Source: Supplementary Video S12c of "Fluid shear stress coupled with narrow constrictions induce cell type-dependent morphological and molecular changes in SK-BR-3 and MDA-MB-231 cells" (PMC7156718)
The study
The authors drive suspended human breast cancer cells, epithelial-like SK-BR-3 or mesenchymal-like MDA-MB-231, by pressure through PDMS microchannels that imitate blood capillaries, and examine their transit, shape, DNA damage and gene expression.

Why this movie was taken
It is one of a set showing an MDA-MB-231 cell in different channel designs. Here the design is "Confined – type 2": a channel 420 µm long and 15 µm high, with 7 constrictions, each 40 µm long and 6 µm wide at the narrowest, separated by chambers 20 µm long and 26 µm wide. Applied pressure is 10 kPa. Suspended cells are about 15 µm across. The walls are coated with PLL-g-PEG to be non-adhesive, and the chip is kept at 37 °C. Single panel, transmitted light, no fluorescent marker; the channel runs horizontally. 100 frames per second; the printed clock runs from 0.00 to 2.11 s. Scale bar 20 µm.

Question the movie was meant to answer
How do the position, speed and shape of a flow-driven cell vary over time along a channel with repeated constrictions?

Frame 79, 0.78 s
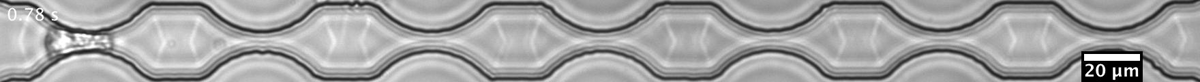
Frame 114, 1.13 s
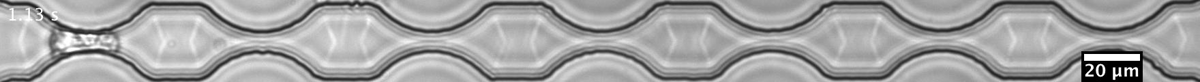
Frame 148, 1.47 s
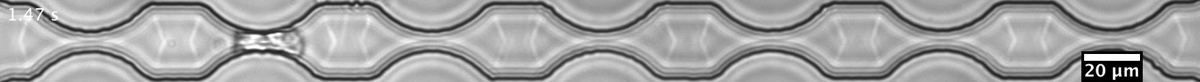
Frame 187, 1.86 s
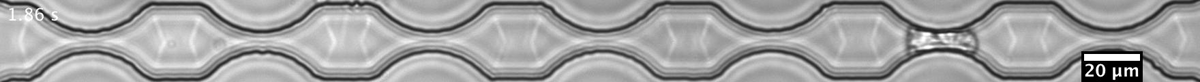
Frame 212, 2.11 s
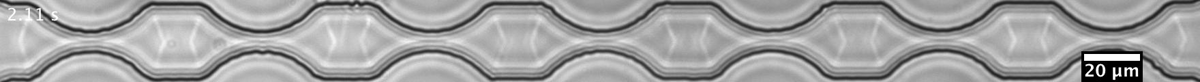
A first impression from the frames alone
The freed cell travels far slower than 10 kPa across this channel alone should allow. Seen: the cell crosses chambers at only about 400-600 µm/s. Inference: a rough laminar estimate for water, with these throats and the full 10 kPa across 420 µm, gives chamber flow of tens of mm/s, when a chamber crossing would fit within a frame. Either most pressure falls elsewhere in the circuit, or the cell, which may touch roof and floor, adds large drag. The earlier notes cite about 0.14 s per unit for an SK-BR-3 cell at 1 kPa, so tenfold pressure bought little speed, though cell type differs. If an external resistance limits flow, load on the cell would change with plugging, and dwell time would not translate directly into stiffness.

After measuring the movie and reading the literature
Freed cell moves far slower than pressure predicts
A cancer cell released from a narrow throat moves about a hundred times slower than the stated pressure should push water, partly because this example film is much slower than the paper's own 10 kPa measurements and partly, it seems, because much of the pressure is lost outside the filmed channel.

What could not be tested comes first: no movie shows tracers in an empty channel, a local pressure or a pressure sweep, so the cause of the slowness is inferred.

The slowness itself is seen. In S12c one MDA-MB-231 cell squeezes out of each throat at about 1.3 mm/s, slows in the chamber and speeds up into the next constriction. It averages 593-629 µm/s in five of six chambers and 904 in the first; each 60 µm repeat takes 88-109 ms. The first reader's 400-600 µm/s covers only the slow part. If all 10 kPa fell along the 420 µm channel, water would cross chambers at about 64 mm/s, essentially the authors' simulated flow. The shortfall is about 100-fold.

The paper's figures split that gap. Its MDA-MB-231 cells at 10 kPa in this design take about 7 ms per repeat, at most about 15. All four S12 movies, five cells, are roughly 15 to 55 times slower than the plotted means, including two of two cells in the open straight channel. S12d's clock runs at 12 frames per second despite a 100 fps caption. Captioned pressure, clock or flow state is probably off. Which one is undecided: brightness and vibration spectra suit about 100-200 fps in S12b and S12c, but S12a's brightness peak does not suit 100 fps. The claim that tenfold pressure bought little speed fails: SK-BR-3 repeats take 140-210 ms at 1 kPa (one cell) and about 11 ms on average at 10 kPa.

A second gap remains in the published averages: straight channels should carry water at roughly 285-420 mm/s, and cells go 8-18 mm/s. It persists in the 20 µm high channel, so contact with roof and floor is unlikely to be the main reason. Relative to straight channels, MDA-MB-231 cells move about 1.5, 1.2 and 1.0 times as fast in types 1-3, nearer flow imposed from outside (1.43-1.65) than channel-limited flow (0.23-0.26) in three of three designs. Two results speak against that alone: SK-BR-3 (about 0.8, 0.6, 0.5) is nearer imposed flow in only one of three, and both lines slow as constrictions lengthen while imposed flow predicts the reverse. Cell-dependent drag is needed too. Feed dimensions are not reported.

External resistance is thus plausible, not measured, and the movie's own slowness is poor evidence for it. The nearest opened paper, PMC8877651, already treats channel resistance in cell transit; only the re-reading of this data set is new.

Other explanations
Cell drag or squeezing as the main cause of gap (2): about 25%. For: confined cells are slower than unconfined; SK-BR-3 slows in constrictions in 3 of 3 designs; speed ratio falls with constriction length in both lines. Against: unconfined cells, which need not touch the roof, are already about 20-fold short; the two S12a cells, of somewhat different apparent size, move at nearly the same speed. A feed of the same height would give a confined/unconfined ratio near 0.56 against 0.44-0.54 observed, so confinement alone does not separate the two.
For the extra 15-55-fold of the movies: lower pressure than captioned about 45%; wrong clock or frame rate about 30%; partial clog, bubble or other low-flow state about 15%; other, including selection of slow cells, about 10%. Against a wrong clock: S12b and S12c (2 of 2 fully decoded movies) show vibration near 0.20 and brightness near 0.5 cycles/frame, as expected for 50 Hz mains at 100 fps; this also fits 200 fps or a codec effect. Against a trustworthy clock: S12d's 12 fps stamp; and S12a has a strong brightness peak at 0.11 (or its alias 0.39) cycles/frame, which mains light at 100 fps would not give.
Tracking, scale or jitter error: under 3% for a 100-fold gap.

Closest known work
Nearest opened: PMC8877651 (passages): theory, simulation and experiment on floating MDA-MB-231, MCF-7 and MCF-10A cells in narrow straight channels; separates the resistance of the cell section from that of the remaining channel, and finds the viscous term much larger than wall friction. Same: channel network resistance and cell size set transit speed. Different: straight design, no comparison across constriction designs. PMC7156718 (opened): source, holds both simulated fluid speed and measured cell speed without discussing the mismatch in the passages read. PMC10786721 (opened by keyword, no matching passage): breast cancer cells in constrictions. PMC10366299, PMC4778142, PMC9072532: only titles and openings seen. Left as new: only the re-reading of this data set (movie against Fig. 2, Fig. 2i against S2). Pressure loss in feed channels is established knowledge.

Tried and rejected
Automatic tracking of S12d failed (focus and stage shifts); frames were read by eye. S12b tracking lost the cell on some frames, so only repeat times were used. Spectra as an absolute clock were indecisive and partly contradictory; S11, S12a and S12d were subsampled and alias. The idea that S11 against S12c shows pressure-independent speed was rejected after Fig. 2e. My rectangular estimate for the unconfined channel (13 µl/min) exceeds the authors' 9.5. S12a scale was read roughly from its bar. No tracer was available.

